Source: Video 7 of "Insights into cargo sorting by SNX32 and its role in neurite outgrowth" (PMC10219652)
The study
The authors examine SNX32, a protein of the SNX-BAR family, asking which proteins it binds, which membrane cargoes it helps to sort in cultured cells, and whether it matters when neuroblastoma cells are induced to differentiate.

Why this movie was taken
It is an add-back control for gene specificity. Mouse Neuro2a neuroblastoma cells stably carrying a doxycycline-inducible, shRNA-resistant SNX32 were transfected with the shRNA shSNX32#4 to deplete endogenous SNX32. About 6 h later the medium was changed to 1% serum with 10 µmol/l retinoic acid, which induces differentiation. Left panel, (-)Dox: resistant SNX32 not induced. Right panel, (+)Dox: resistant SNX32 induced. Greyscale transmitted light (phase contrast), ×4 objective, no fluorescent marker shown. One frame every 15 min for 48 h; the printed clock (hours:minutes) runs from 00:00 to 48:00. The file repeats frames (about 193 distinct). The scale bar length is not stated. The caption mentions BSG downregulation, but the methods and main text describe SNX32 depletion.

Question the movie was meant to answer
How do the shape and processes of SNX32-depleted cells change over 48 h, and does inducing resistant SNX32 make any difference?

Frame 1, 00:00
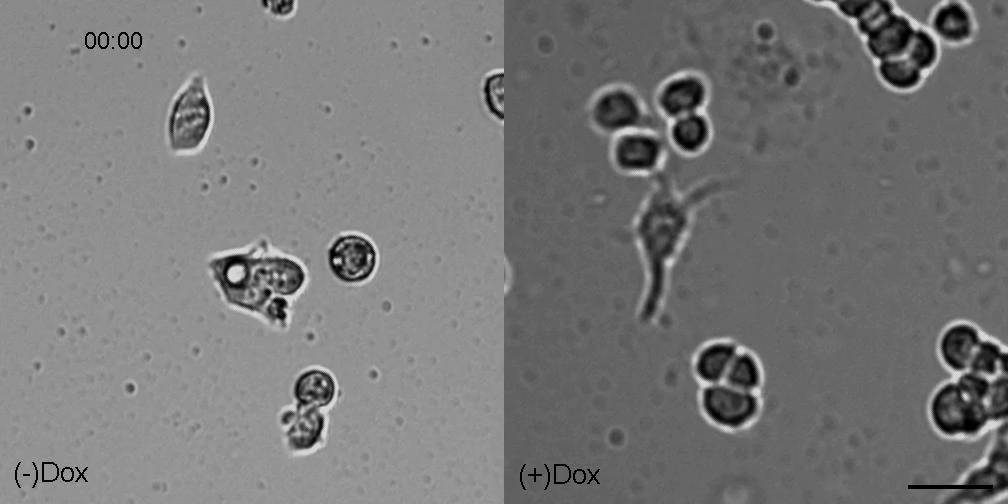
Neuro2a cells are neuroblastoma cells that retain a neuron-like programme. In other work, retinoic acid acting through nuclear receptors, together with low serum, slows their division and drives neurite outgrowth. A neurite needs microtubules to extend its shaft, actin and adhesion to pull its tip forward, and a steady supply of membrane and surface receptors. SNX-BAR proteins bind endosomal membranes and help shape the tubules that carry cargo back to the cell surface or the Golgi, so losing SNX32 could plausibly starve a growing process. The experiment asks whether shRNA-resistant SNX32 restores outgrowth, which would argue against an off-target effect.

At the start most cells are undifferentiated. Without Dox, some are round and weakly spread, one is a short spindle, and one has flattened into an angular shape around a large clear vacuole, but none carries a long neurite. With Dox, most cells are round and clustered, perhaps from recent divisions, yet one already has a slender body with extended processes. The panels therefore do not start matched, and that head start cannot simply be credited to rescue. Only about 6 h after transfection, SNX32 depletion is probably incomplete, and neither its level nor which cells took up shRNA is visible here.

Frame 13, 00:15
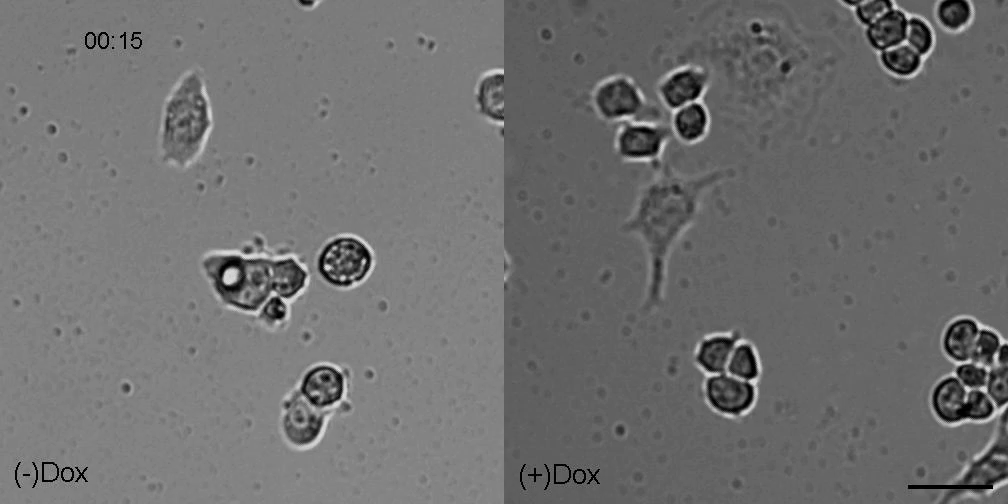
Cells are spreading and remodelling their edges, which fits actin pushing the membrane outward and new adhesions holding it down. Without Dox, the short spindle cell broadens and loses its bright rim as it flattens, and focus there barely changes, so this is real spreading. With Dox, the process-bearing cell appears to widen and shows a short side projection, while its longer processes look thinner and do not lengthen. Several neighbouring round cells look more angular, as if gaining attachments. The first +Dox image is out of focus, however, so part of this change, perhaps even the projection, may only have become visible rather than grown.

Fifteen minutes is very short for retinoic acid-driven gene expression to build neurites, so this is more likely adhesion and cytoskeletal adjustment, perhaps after the medium change. It says nothing yet about SNX32.

The vacuolated "cell" noted earlier now looks like at least two cells in contact, since a boundary separates the right-hand lobe.

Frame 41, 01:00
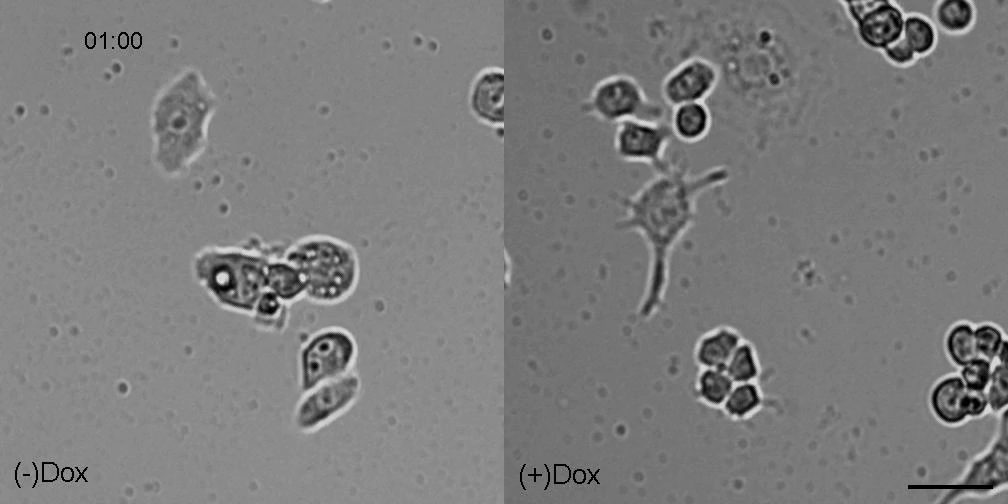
Proliferation continues beside early shape change, so retinoic acid and low serum have not yet stopped the cell cycle, as expected within an hour. With Dox, the largest cell of the trio is replaced between 00:30 and 00:45 by two smaller cells side by side. This is most likely cytokinesis, in which an actomyosin ring pinches the mother in two, though the furrow itself falls between frames. The daughters and some neighbours bear short, fine spikes, probably actin protrusions or retraction fibres rather than neurites.

Without Dox, the granular round cell joins the vacuolated group through a narrow contact, then presses against it and flattens. In the pair below, the cells shift around each other and the round partner turns angular by 01:00, while the isolated spindle cell keeps broadening. These cells can evidently still adhere and move.

The process-bearing +Dox cell's processes regain contrast without clear lengthening, so their earlier thinning was probably a focus effect. Nothing yet separates the conditions.

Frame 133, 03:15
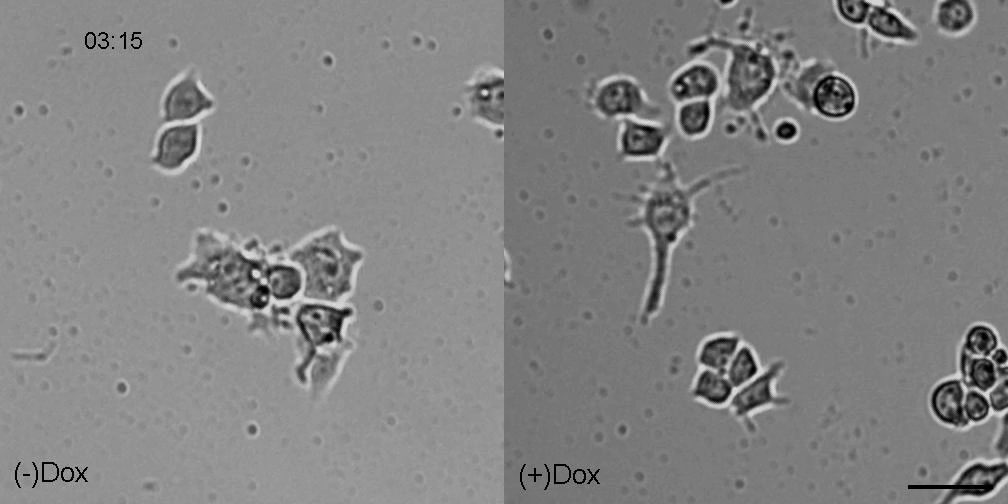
Depleted cells can still divide: without Dox, the isolated spindle cell rounds up between 02:00 and 02:30, shows a dark bar that is almost certainly its metaphase plate until 02:45, and is two flattening daughters by 03:15. Retinoic acid has therefore not yet stopped this cell's cycle.

In the -Dox group, the large vacuole shrinks steadily and is gone by about 02:30, while its cell and the granular neighbour spread ragged, angular margins. The vacuole may be a macropinosome or swollen endosome losing fluid and returning membrane to the surface, but contrast alone cannot show that. The upper cell of the pair joins this group and keeps a short tail.

With Dox, a large, very flat cell beside the upper cluster abruptly contracts between 02:30 and 02:45, leaving branched strands. Actomyosin contraction probably pulled in its lamella, so these strands look like retraction remnants more than grown neurites. One cell of the quartet extends short processes that persist. The established long process barely lengthens, so rescue remains untested.

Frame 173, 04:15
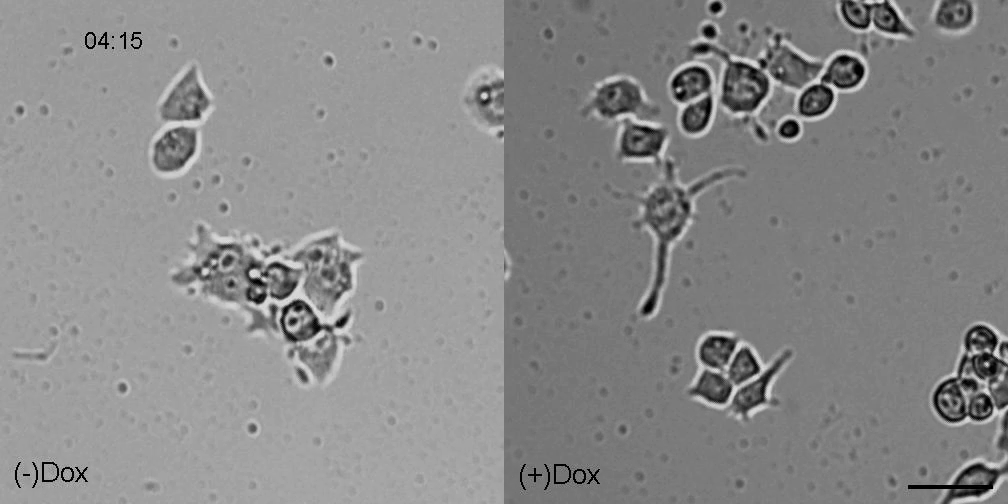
Division continues with Dox, while the cells without Dox only change shape in this hour. With Dox, the round cell at the edge of the upper cluster stays spherical through 03:45 and is two small touching daughters by 04:00. Its rounding was therefore mitotic, and differentiation medium has not yet stopped this cell cycling either.

The +Dox cell with the long process keeps testing its surroundings: its tip forks at 03:30, loses the fork by 03:45 and ends as a dense bulb, with no net lengthening. This resembles a growth cone whose actin protrusions fail to stabilise, perhaps because microtubules do not follow. In the quartet, one short process becomes dominant and lengthens modestly, an early sign of polarisation. The large contracted neighbour keeps rounding up, which supports retraction.

Without Dox, the tailed cell shifts, throws out an arm by 03:30, then rounds abruptly by 04:15, leaving dark remnants; mitotic entry or detachment could explain this. The lower daughter of the isolated pair also draws in its corners and becomes ovoid. Rescue still cannot be judged.

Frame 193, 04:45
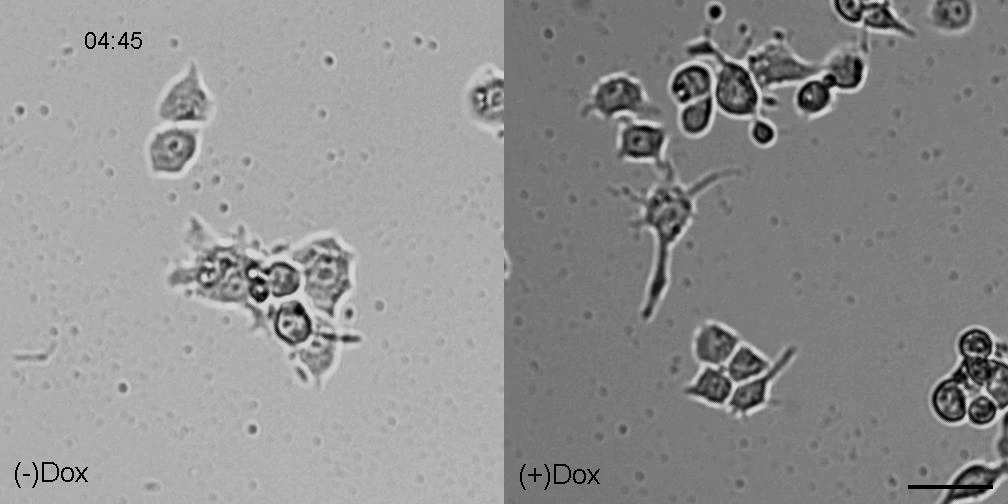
Adhesion and cortical tension are still reshaping these cells faster than neurites are growing. Without Dox, the lower daughter of the isolated pair re-spreads into a flat polygon by 04:45 without dividing, so its rounding was a transient contraction or post-mitotic adjustment, not a new mitosis. The formerly tailed cell stays round, and the dark remnants beside it resolve into a straight, thin process. No metaphase plate is visible, which favours contraction or partial detachment over mitosis, though early mitosis is still possible.

With Dox, the long process turns its blunt end into a narrow tip while the dense swelling comes to lie farther back along the shaft. Cytoplasm or organelles are probably redistributing behind a cautiously probing growth cone, since net advance is very small. The large contracted cell narrows further, and a small round body moves in and becomes tethered to it; this may be a small cell or a fragment. The quartet's leading process persists without clear lengthening. The conditions still cannot be separated.

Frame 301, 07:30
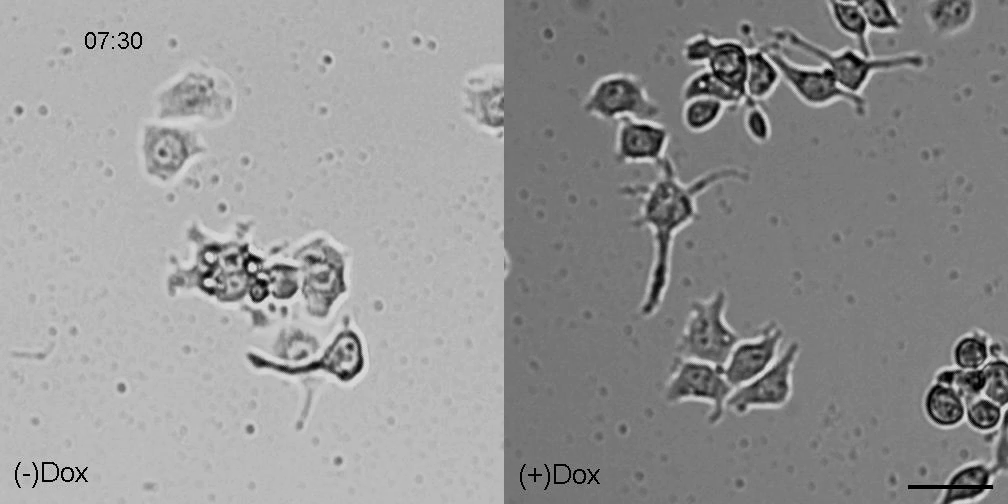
Some cells now change from spreading to polarising, and this happens in both conditions. Without Dox, the formerly tailed cell wavers between angular and round until 06:00. It then re-spreads with a process reaching past its flat neighbour, and by 07:30 its soma has moved to that side, leaving a long process behind. The soma was probably pulled along an anchored leading process by actomyosin and microtubule motors, so much of this length may come from body translocation rather than tip growth. The cell never divided, which settles its earlier rounding as contraction, not mitosis. Depletion, if it is effective in this cell, does not block process formation.

With Dox, two small cells at the edge of the upper cluster, probably the recent daughters, flatten by 05:30 and grow several slender processes by 07:30. The quartet spreads, its dominant process broadening into the body rather than lengthening. The established long process stays stable, so rescue remains unproven.

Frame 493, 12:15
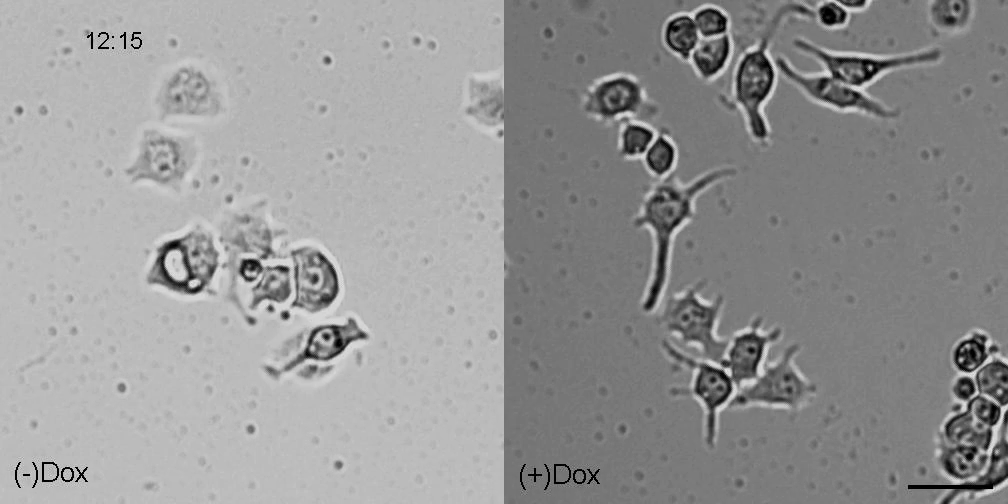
Body movement, rather than steady tip growth, sets process length in the polarised -Dox cell, and division continues in both panels. This cell does not keep its long process: its soma shuttles back and forth over the flat neighbour, shortening one extension while lengthening the opposite one, and it ends as a short spindle. This supports soma translocation, perhaps because its microtubules or adhesions are not stably biased to one side.

In the nearby group, vacuoles have reappeared in a cell with two nuclei inside one outline, so it is probably binucleate. It rounds into a sphere by 09:15, elongates at 10:15 and is two bodies by 10:30, an ordinary two-way division despite the paired nuclei. One product carries a large vacuole, probably formed by fusion of smaller ones; the other flattens strongly.

With Dox, a cell leaves the upper cluster and elongates, two neighbours become slender spindles, and one quartet cell grows a short downward process that is visible from about 08:00 and persists. An angular cell rounds by 11:00 and is two by 11:45. This would fit rescue, but the unmatched start and few cells prevent that conclusion.

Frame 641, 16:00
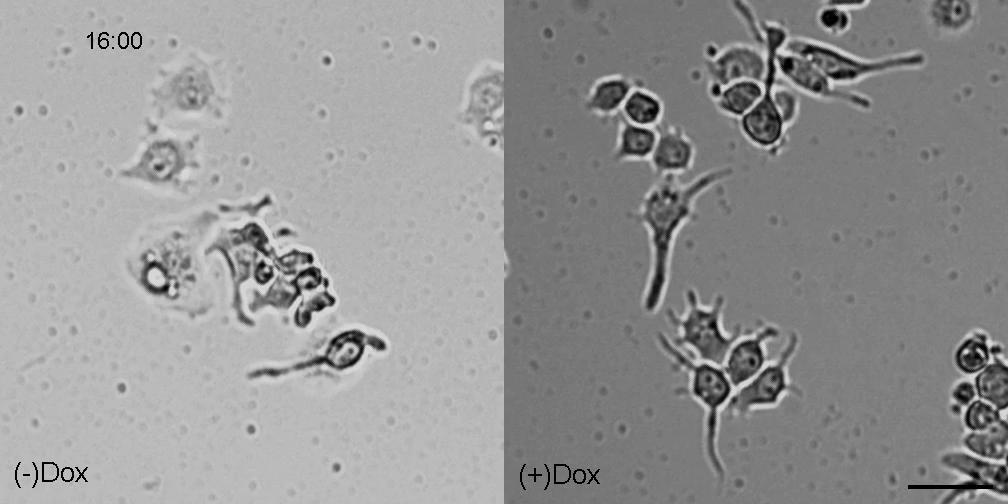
Genuine neurite extension is now clearest with Dox: one quartet cell keeps its soma in place while its downward process lengthens by about one soma width between 12:15 and 15:00 and then holds, implying tip advance with microtubule and membrane supply rather than soma displacement. The older long process holds its length. Division continues too: a spiky cell rounds by 12:45, shows a dark bar resembling a metaphase plate, and is two daughters by 15:00, a fairly long mitosis.

Without Dox, the spindle cell's soma again moves away from an anchored tip, and by 16:00 it carries a long, thin process. Long processes are therefore not confined to Dox. The large vacuole breaks into smaller ones and shrinks as its cell flattens, perhaps through membrane fission and fluid loss.

Nearby, a broad cell with a single visible nucleus becomes a sphere by 15:00, elongates with a notch at 15:45, and at 16:00 is a chain of irregular blebs. Its elongation just beforehand favours cytokinesis with vigorous blebbing, which in other cells occurs at the poles as the cortex softens during anaphase (PMC8065111), though apoptotic fragmentation is not yet excluded. Rescue remains unproven.

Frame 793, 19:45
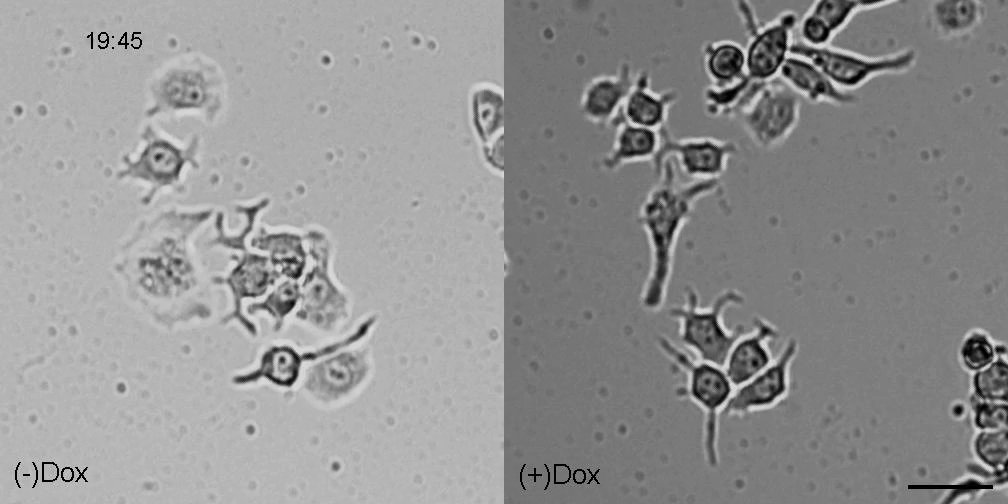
The blebbing cell without Dox completed an ordinary division: by 16:15 its irregular pieces have become two daughters, one rounded and one that flattens strongly by 16:45. By 17:15 these two lie among two cells that were already there, a small compact one and the branched daughter of the earlier division, so four cells occupy the site without any multipolar division. Rapid recovery of smooth, spreading cells rules out apoptosis. A small dark, refractile body sits where these cells meet throughout; it was already beside this group at the start, so it did not come from this division and is probably an old cell fragment or dead cell.

The adjacent cell's large vacuole shrinks to a small remnant by 17:15 and is gone soon after 18:00, as the cell spreads. The spindle cell's soma travels back toward its anchored tip between 18:00 and 19:45, shortening that process and drawing out a thin one behind. Its length still comes largely from body movement.

With Dox, a clustered cell's soma likewise moves up along its process. The quartet's downward process stops extending and shortens slightly, while small neighbours sprout short projections. Outgrowth is intermittent, and rescue remains unproven.

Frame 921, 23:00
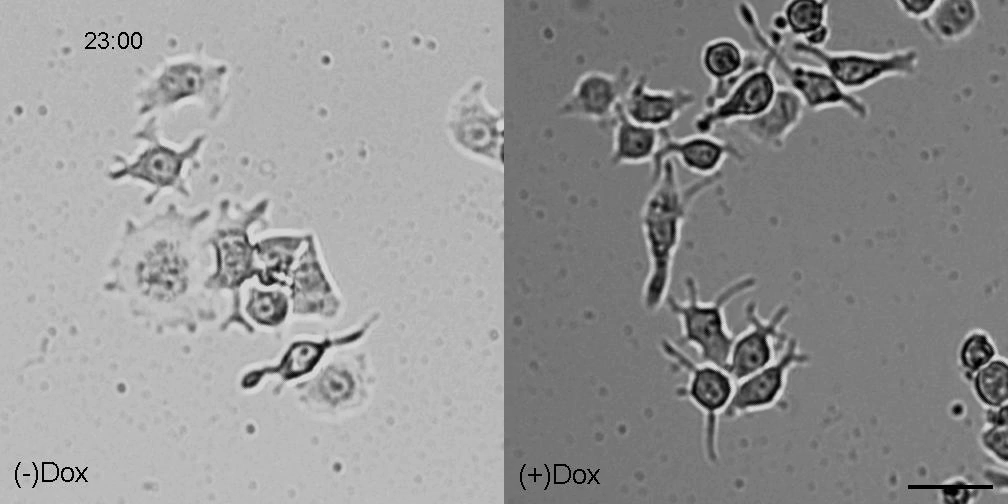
Soma translocation now shows clearly in both conditions, so it is not peculiar to depleted cells. With Dox, one upper-cluster cell holds its soma nearly still until about 21:45, then slides down its stout lower process by 23:00. A long thin process lies behind it, probably drawn out as an anchored tip resisted actomyosin- or motor-driven body movement. The established long-process cell narrows as its granular body extends into the shaft while the tip stays put. In the quartet, by contrast, the upper cell straightens and lengthens one process without moving its soma, which better fits true outgrowth; the downward process merely holds.

Without Dox, the spindle cell's soma shuttles over short distances and ends farther from the tip it had approached, so that short process lengthens again and its end swells into a bulb, while the long thin process on the other side persists. Between the recent daughters and their neighbours, the dense body is squeezed into a narrow, folded shape from about 21:30 as the cells press together. It deforms rather than disappears, so neither uptake nor digestion is shown. The surrounding cells keep only short arms. Rescue remains unproven.

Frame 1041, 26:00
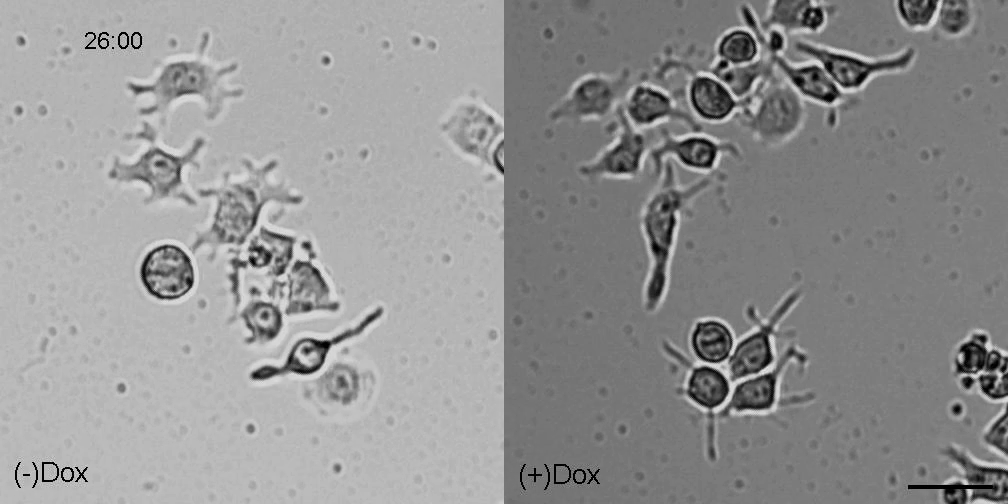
Mitosis now overrides process growth in both conditions, so a day of retinoic acid and low serum has not withdrawn these cells from the cycle. Without Dox, the huge flat cell, a daughter of the paired-nucleus cell, draws in its margin at 25:00 and is a sphere by 25:15. Banding across it at 26:00 probably marks aligned or separating chromosomes. The sphere is about a quarter wider than that of the isolated spindle's lineage would need to be to match other small cells here, which fits a larger, possibly polyploid cell. With Dox, the quartet's upper cell loses its processes and rounds between 25:00 and 25:30, then shows a bar resembling a metaphase plate. The outgrowth I credited to it was therefore reversible, presumably because its microtubules were reassigned to a spindle. The upper-cluster cell that had slid along its process also rounds, but no plate is clear.

A quartet neighbour lengthens an upward process without displacing its soma, consistent with true outgrowth. Without Dox, the branched sister of the huge flat cell crawls away from the group after 23:00, leaving a spiky strand, while the spindle cell's soma shuttles in and out again.

The dense body rounds up again by 23:30 once the cells around it part, so it was only deformed. Rescue remains unproven.

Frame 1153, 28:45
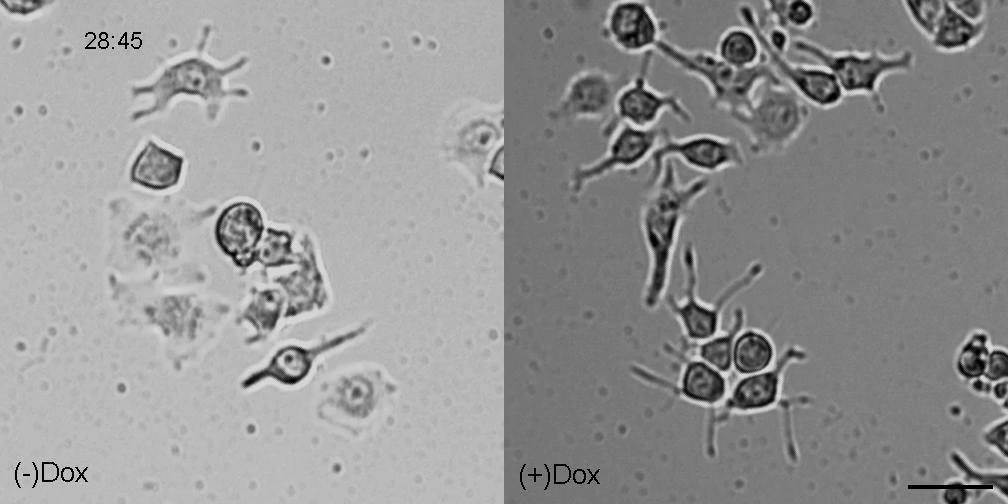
Mitosis resets cell shape in both conditions, but the daughters differ. Without Dox, the banded sphere is two cells by 26:30, so its bands were probably separating chromosomes. Only 15 minutes later both daughters are very flat like their mother, probably by rapid actin-driven spreading. With Dox, the quartet's metaphase cell also divides by 26:30. One daughter shows two processes by 27:00 and has lengthened both by 27:45 without moving its soma, so their tips truly grew. They run much where the mother's processes had been, perhaps along cytoskeleton or adhesion sites retained through mitosis; its sister stays compact.

Outgrowth remains reversible. The +Dox neighbour credited with true outgrowth rounds between 28:15 and 28:45, losing its process, while other quartet cells extend theirs. Two multi-armed -Dox cells lose their arms in the same interval: one becomes spherical, one a compact polygon. Mitotic entry or contraction could explain this.

The rounded upper-cluster +Dox cell migrates away undivided, stretching a long process behind it, so its rounding was probably not mitotic. The daughter contrast fits rescue, but the mothers already differed.

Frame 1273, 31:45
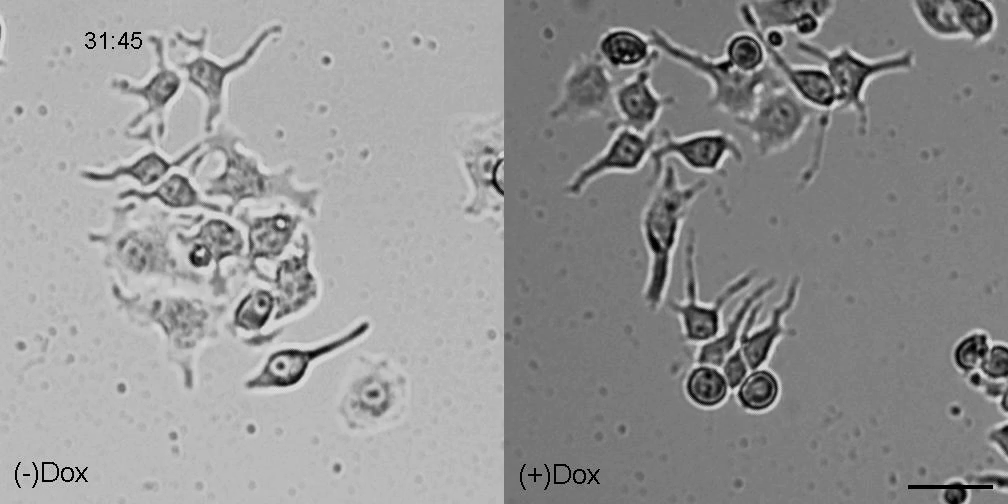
A burst of division now overturns my last contrast between daughters, because daughters without Dox also regrow processes quickly. The compact polygon was in mitosis, not merely contracting: by 29:15 it is two cells with dark, probably chromosomal bars, and by 29:45 both have arms. The many-armed cell above rounds by 29:15, divides by 29:45 and yields two many-armed daughters by 30:15. One arm then lengthens. Adhesive traces may favour re-growing the mother's shape; in other cells, retraction fibres kept through mitosis guide daughters back into the mother's footprint (PMC7614879). The granular sphere divides only by 30:45, and one daughter flattens extremely within half an hour. The dense body sits outside that sphere throughout, so this cell has not engulfed it.

With Dox, the rounded quartet cell likewise divides by 29:30, and processes rise from the daughters' region by 31:15. Two lower cells abruptly lose theirs by 31:45, probably entering mitosis. In the upper cluster, a thin process extends from 30:45 with little soma movement, consistent with true outgrowth. Rescue remains unproven.

